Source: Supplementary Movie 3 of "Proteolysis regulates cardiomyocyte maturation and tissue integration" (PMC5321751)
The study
The authors make zebrafish mutants for asb2b, which encodes an E3 ubiquitin ligase subunit expressed in the heart, and examine the heart muscle cells (cardiomyocytes) of living embryos. They also move cells between embryos at the blastula stage, producing chimeric hearts that contain both donor and host cells.

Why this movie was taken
It is the control for the transplantations, with wild-type donor cells in a wild-type host; a companion movie uses asb2b mutant donor cells. Donor cardiomyocytes carry myl7:LIFEACT-GFP (green) and host cardiomyocytes carry myl7:LIFEACT-tdTomato (red). LIFEACT labels the myofilaments, and the myl7 promoter limits it to cardiomyocytes. One view of one heart, at 50 hours post fertilization. The printed clock runs from 0 to 0.672 s over 29 frames, about 24 ms apart if evenly spaced. Scale bar 20 µm. The frames do not label which chamber is the atrium and which the ventricle.

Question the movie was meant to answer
How does a wild-type heart containing transplanted wild-type cells move, and how do the donor and host regions of its wall behave?

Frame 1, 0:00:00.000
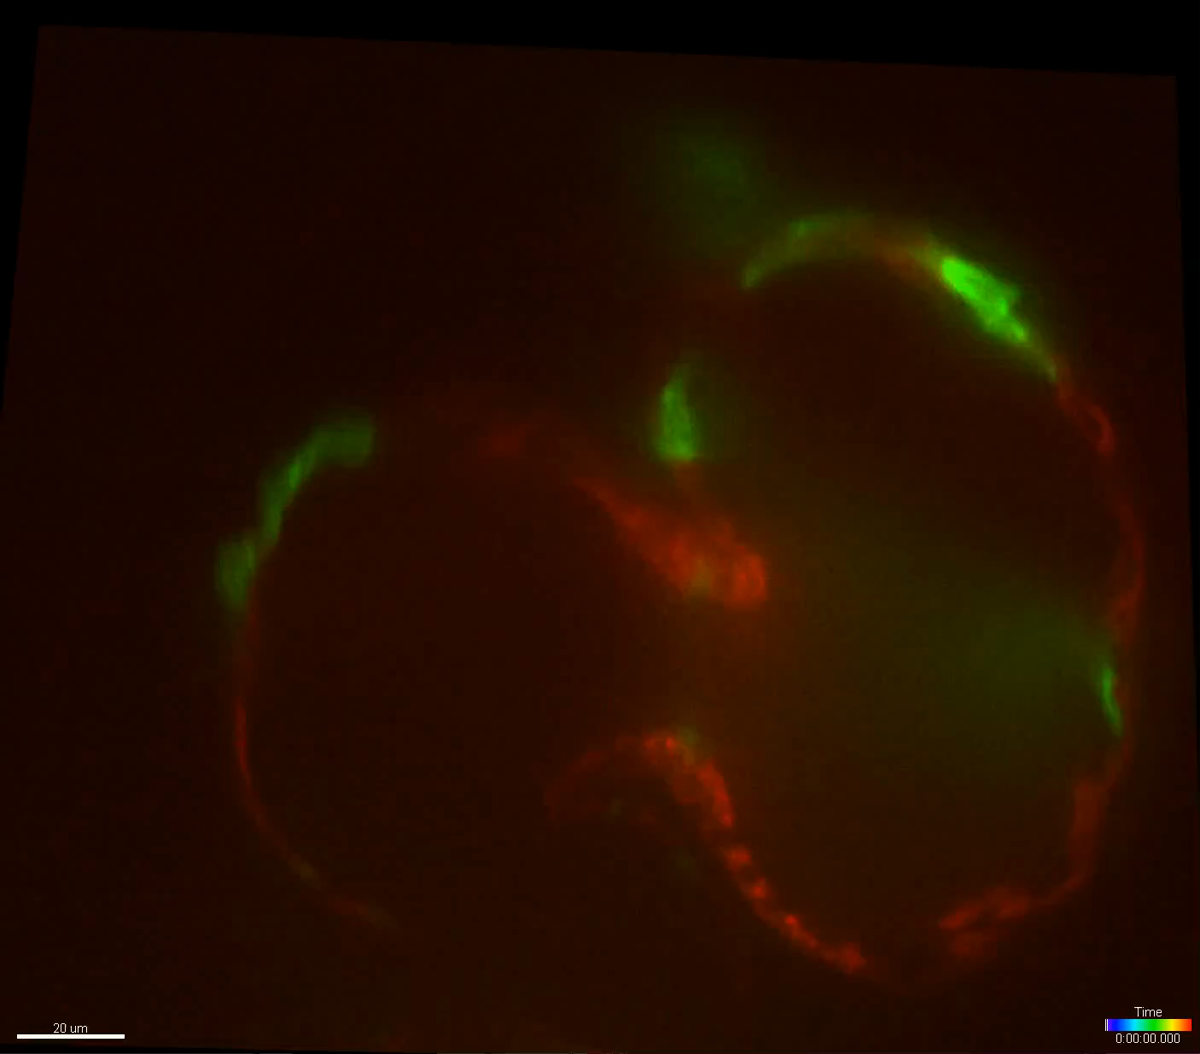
This is a two-chambered embryonic heart whose wall, at this age, is largely a single layer of cardiomyocytes around an unlabelled endocardial lining and blood. In a normal beat, excitation spreads from the atrium, is delayed at the atrioventricular canal and then sweeps the ventricle, so the chambers shorten in turn. Gap junctions carry the signal between neighbours, and adhesive junctions transmit the force generated as myosin pulls on actin filaments. LIFEACT marks that actin, separating donor (GFP) from host (tdTomato) muscle.

The graft has produced a mosaic: donor cardiomyocytes form short patches in both chambers, in line with host cells along the wall. The test is whether those patches shorten and relax with their neighbours, giving a baseline for mutant donor cells.

Both chambers are rounded and open, joined through a constriction flanked by thick host myocardium, the likely atrioventricular canal. The chamber with the more robust wall is probably the ventricle, and the gap between its donor patches may lead to the outflow tract; the thinner-walled chamber would then be the atrium. The ventricle's wide lumen and stretched wall suggest that it is relaxed and filled, but one frame cannot establish the phase. Diffuse GFP across its lumen is probably donor muscle outside the focal plane.

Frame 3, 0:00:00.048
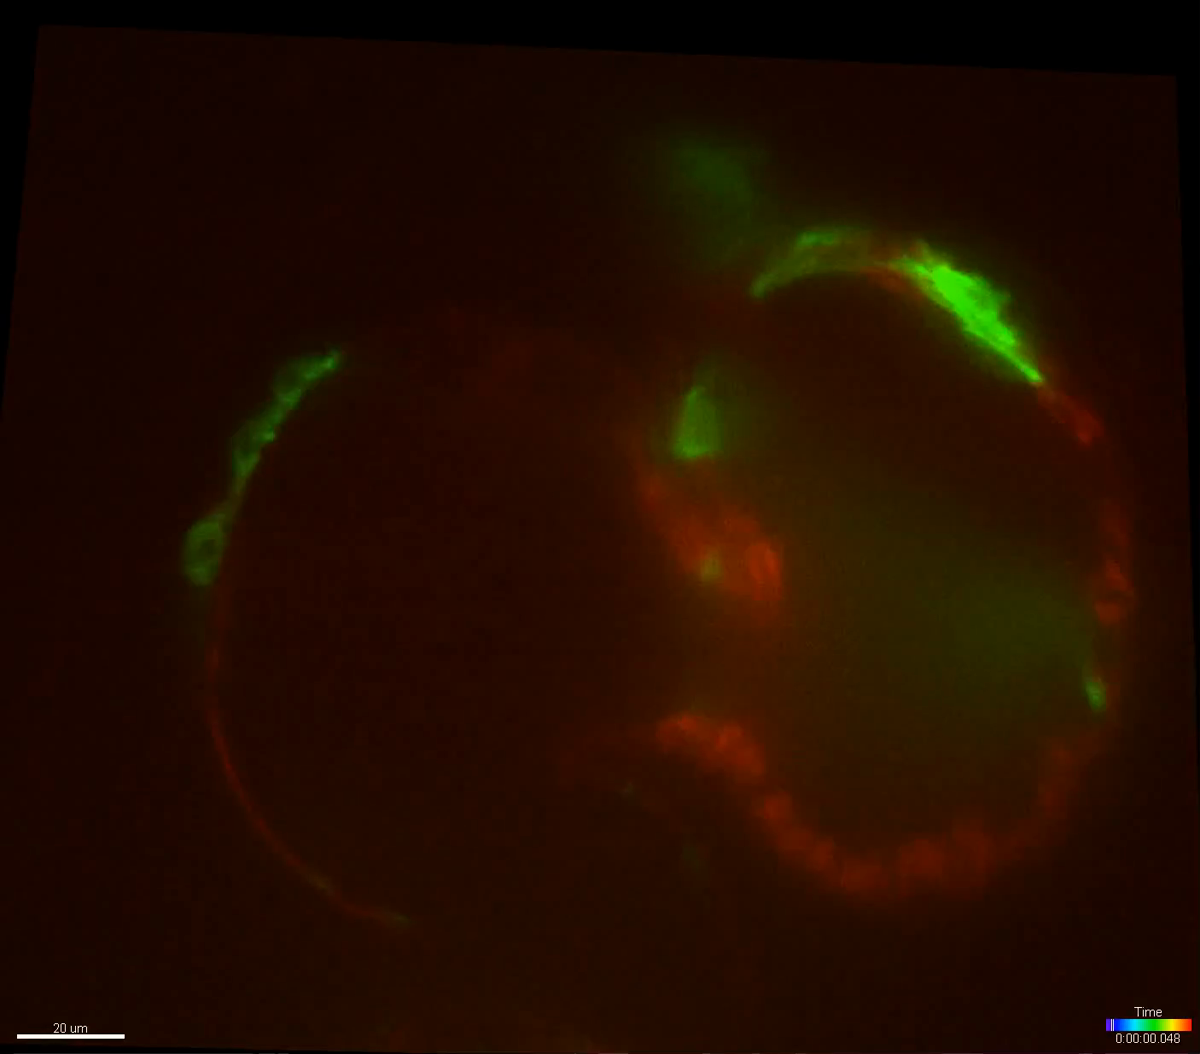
The likely ventricle has entered systole while the likely atrium relaxes and fills, which supports the earlier reading that the ventricle began the movie relaxed. Within 48 ms, host myocardium across the ventricle from the donor-rich wall moves about 10–19 µm into the lumen, farthest at its deepest part and faster in the second 24 ms. Its beaded strip of cells gathers into a thicker band, as expected when sarcomeres shorten and cells keep their volume, though motion blur may exaggerate this.

The donor-rich wall moves inward much less. Its bright donor patch looks longer and broader, so it may be stretched before it shortens, but cells rotating into focus could explain that too. The small donor patch on the ventricle's outer wall first slides about 5 µm toward the contracting host muscle, then moves inward with its host neighbours.

The atrium widens mostly at its roof, between the donor patch and the canal, which moves about 14 µm outward. The donor patch lengthens and straightens while staying continuous with thin host muscle, so donor cells are stretched along with the wall. Venous inflow probably drives this filling, helped by the canal's host muscle shifting toward the ventricle.

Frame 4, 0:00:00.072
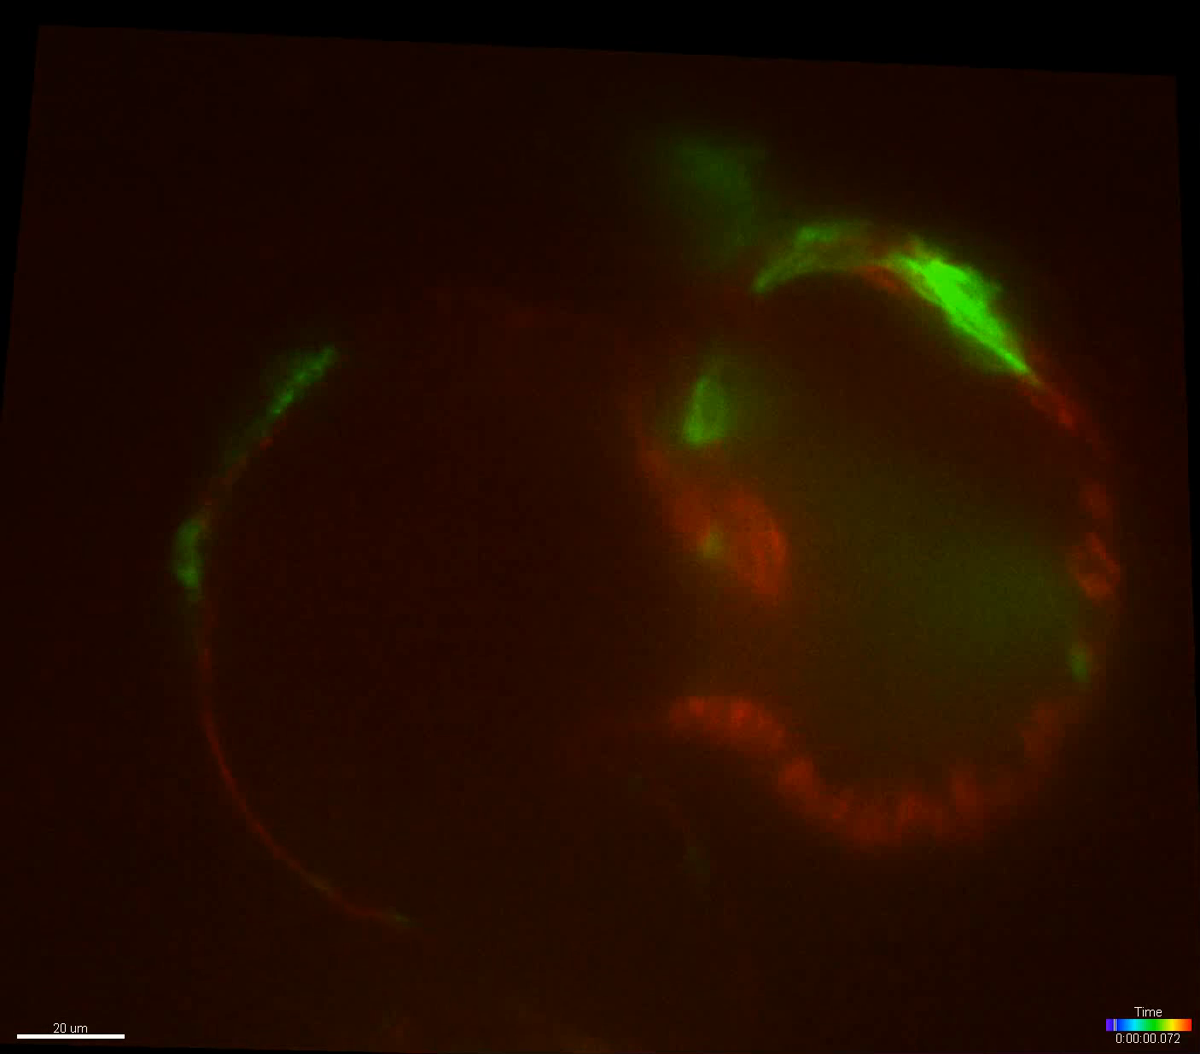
Ventricular systole has reached its fast phase. Host myocardium opposite the donor-rich wall travels another 8–11 µm or so inward over most of its length in 24 ms, about the same speed as in the preceding 24 ms and faster than at onset, as most of its cardiomyocytes presumably now shorten near peak velocity. Its cells stand out as blocks, consistent with thickening as they shorten. On the outer wall, the small donor patch moves inward about 6 µm, much like the host cells beside it, so it is well coupled mechanically, although it could be carried passively. The diffuse GFP shifts inward too, supporting out-of-focus donor muscle moving with the wall.

The large donor patch moves only 2–3 µm and shortens little. Host muscle beside it also moves less than the opposite wall, so tethering near the probable outflow tract could explain this without weak donor cells.

The atrium is still filling: its outer wall advances about 3 µm and its roof about 4 µm, while its far end stays put. Thin host muscle now shows between its donor cells, through stretching or a shift in focal plane.

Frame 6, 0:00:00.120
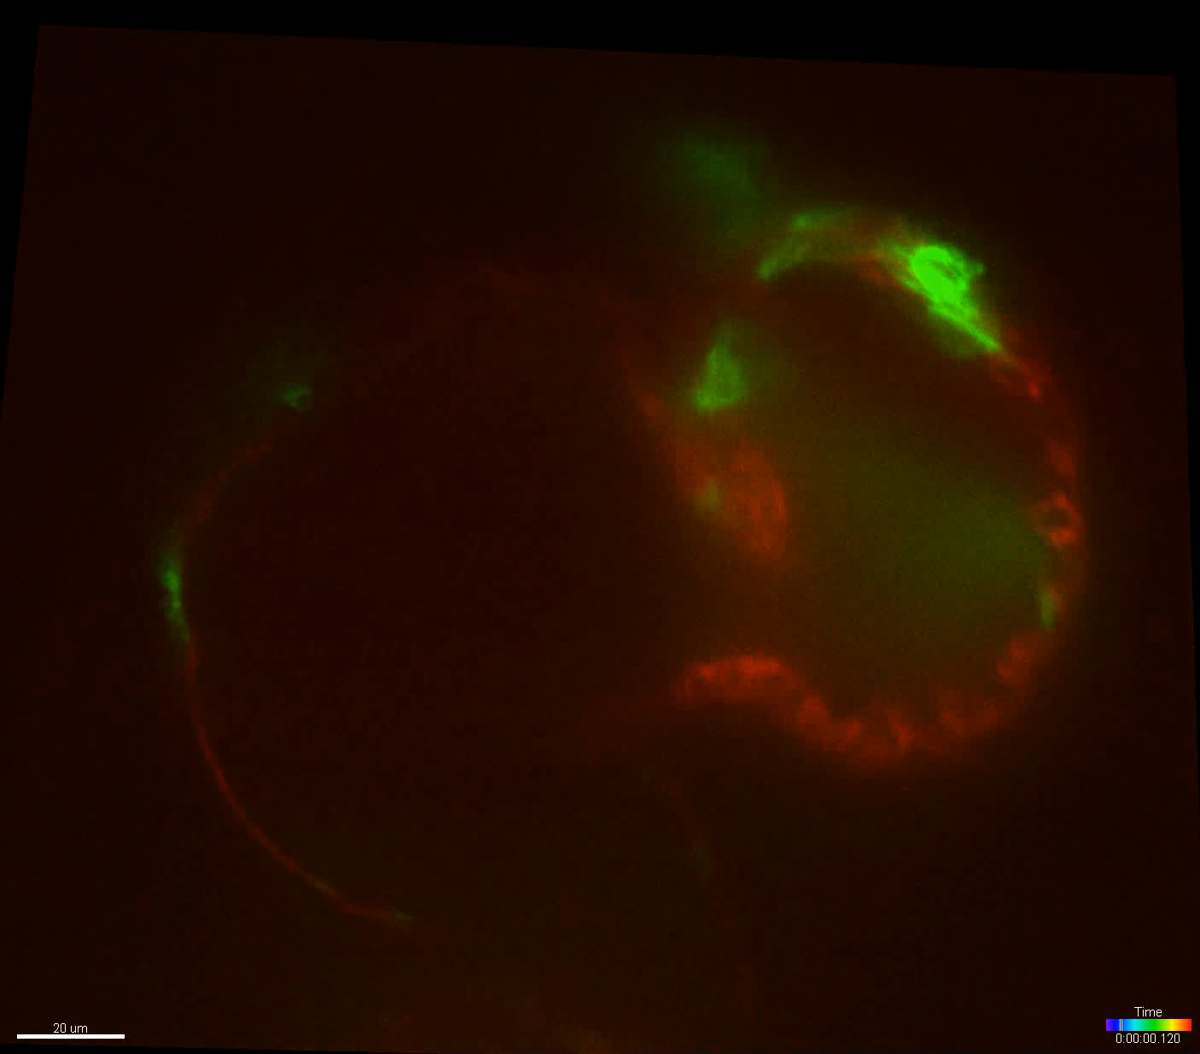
The ventricle is in mid-ejection, and its contraction is beginning to slow. Host myocardium opposite the donor-rich wall moves about 9 µm inward in the first 24 ms, then about 6 µm in the next. Shortening probably slows as sarcomeres approach their working limit and activating calcium passes its peak. Host cells on the outer wall look more compact as they crowd together.

The large donor patch now shortens visibly, by perhaps a fifth, while thickening and showing curved myofilament bundles. This suggests its delayed shortening was due to timing or tethering rather than weakness, although rotation or compression by neighbours could contribute. The small outer donor patch travels about 12 µm, closely matching adjacent host cells.

The canal's two host-muscle lips shift together toward the outflow side, leaving a gap of similar width; valve closure cannot be judged because the endocardium is unlabelled.

The atrium still fills: its outer wall advances about 3 µm, and the mid-wall donor patch lengthens and thins. The other atrial donor patch mostly leaves focus, so its apparent shrinkage is not evidence of contraction.

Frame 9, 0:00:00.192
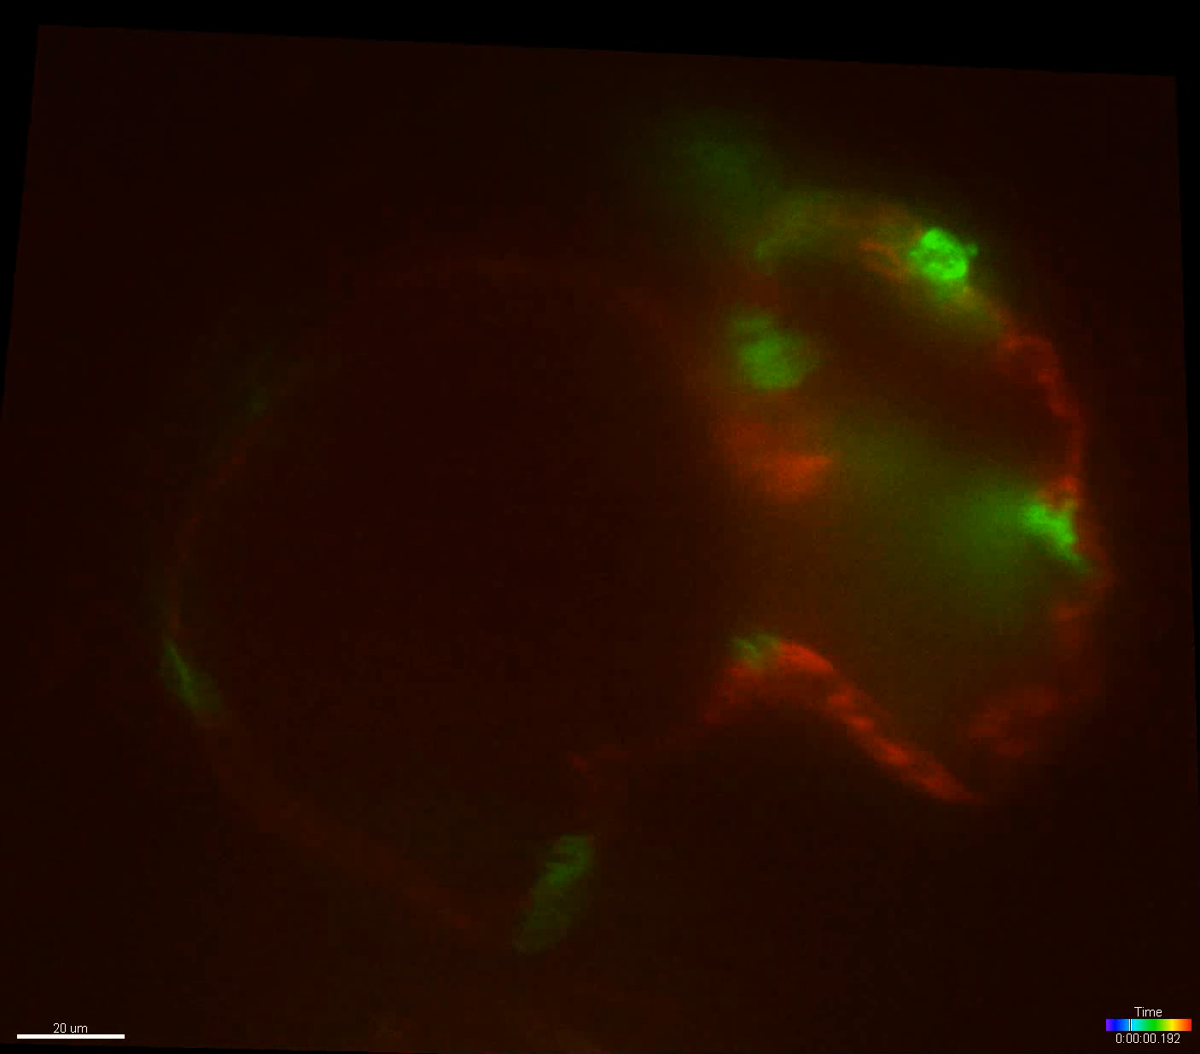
The ventricle reaches the end of its inward stroke and probably begins to relax. Host myocardium opposite the donor-rich wall barely moves for 24 ms, then its outermost part recoils about 10 µm, mostly in the last 24 ms, while the part next to the canal is still drawn inward. The outer wall follows late, by about 5 µm, and its beaded host cells smooth into a thinner strip, as expected when calcium is cleared, crossbridges detach and muscle lengthens. Rotation through the focal plane could contribute.

The small outer donor patch slides roughly 13–18 µm along the wall, enlarging as more donor muscle comes into focus. The large donor patch keeps getting more compact even as the opposite wall recoils, but its tail blurs, so its apparent shortening is weaker evidence of contraction than I suggested.

The canal's host lips move further toward the ventricle and separate. The atrium seems near maximal filling: its donor muscle slides along or into view, and the wall far from the canal shifts slightly inward and blurs in the last 24 ms, possibly the start of atrial contraction.

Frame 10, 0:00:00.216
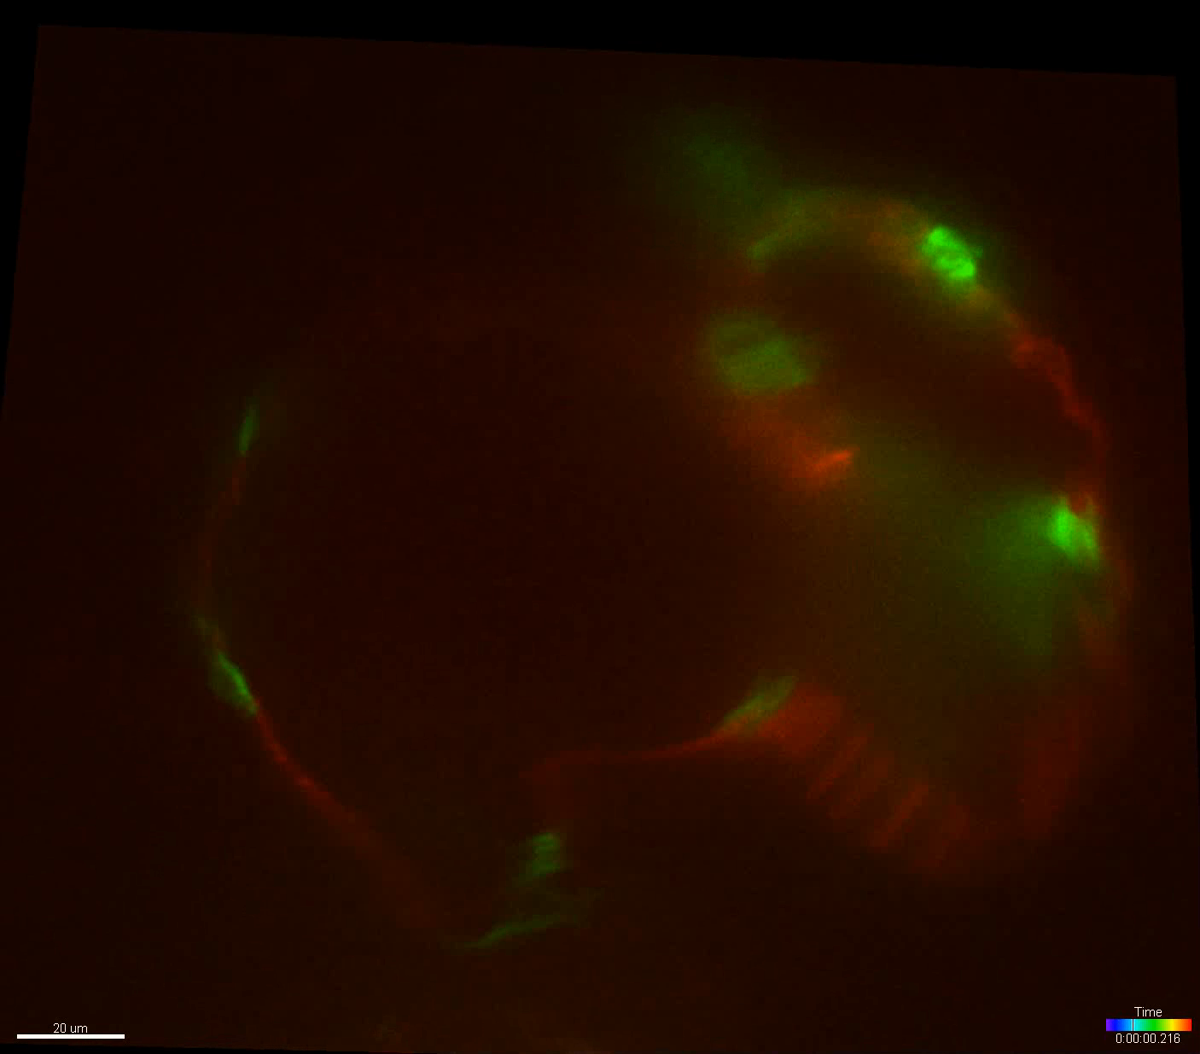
The atrium is now contracting and probably driving blood into the relaxing ventricle, which supports the atrial start I suspected. In 24 ms its outer wall moves roughly 6–9 µm inward, and the mid-wall donor patch travels with the host muscle on either side without a visible break. That supports good mechanical coupling, but the patch's own shortening is too small to separate from rotation. A second donor patch sharpens at the far end, probably by moving into focus.

Ventricular filling accelerates: host myocardium opposite the donor-rich wall is thrown outward so fast that its cells smear into parallel streaks about 13 µm long, which record motion rather than cell shape. The outer wall and its donor patch move only a few micrometres outward, and the large donor patch barely moves, so the wall still expands unevenly.

The canal's lips part by another 11–14 µm, consistent with forward flow, and the outflow-side lip moves mainly into the ventricle. The atrial muscle beside one lip is drawn into a thin strand, probably stretched by the descending ventricular wall.

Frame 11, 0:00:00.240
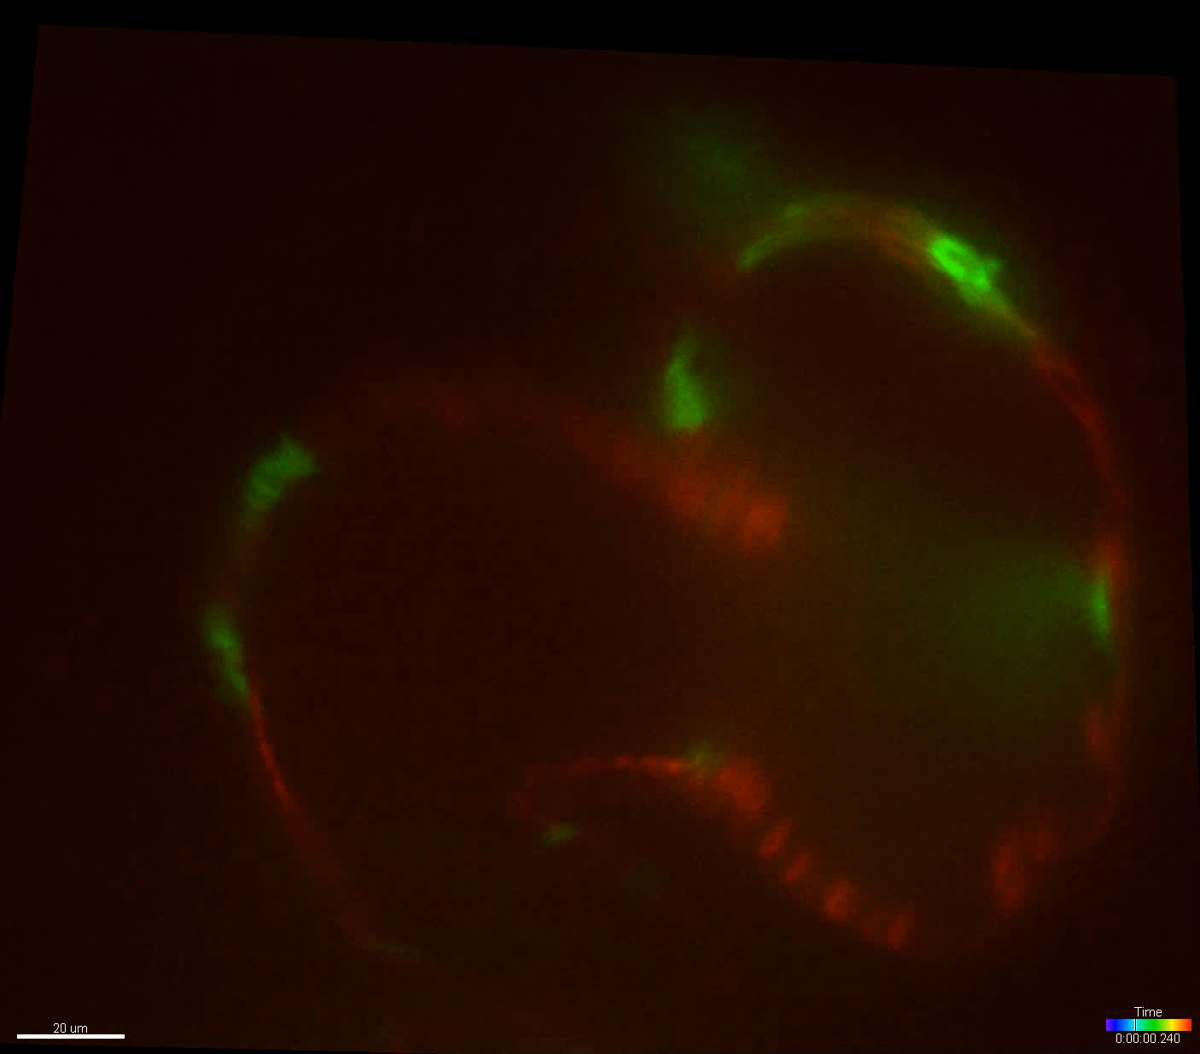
The atrium is now emptying into a rapidly enlarging ventricle. The atrial roof, between the donor muscle and the canal, sweeps about 15 µm inward and the outer wall another 4–8 µm, so the chamber shortens around most of its visible outline, although its lower wall swings outward and adds some rotation. Both host-muscle lips of the canal travel about 15 µm back toward the atrium with little change in their gap. Atrial contraction and ventricular recoil probably both drive this. Host muscle on the canal side of the atrium comes into view, and the far donor patch moves about 10 µm inward with the wall, though its larger size may reflect focus.

The ventricle is still filling: host myocardium opposite the donor-rich wall moves roughly 13 µm outward, and its streaks resolve into separate cells spaced along a longer wall. The small outer donor patch slides about 16 µm back along the wall and flattens as host muscle beside it smooths. The large donor patch lengthens by about a quarter, suggesting that wild-type donor cells stretch with the host, although rotation could contribute. The strand beside the canal shortens slightly, consistent with released tension.

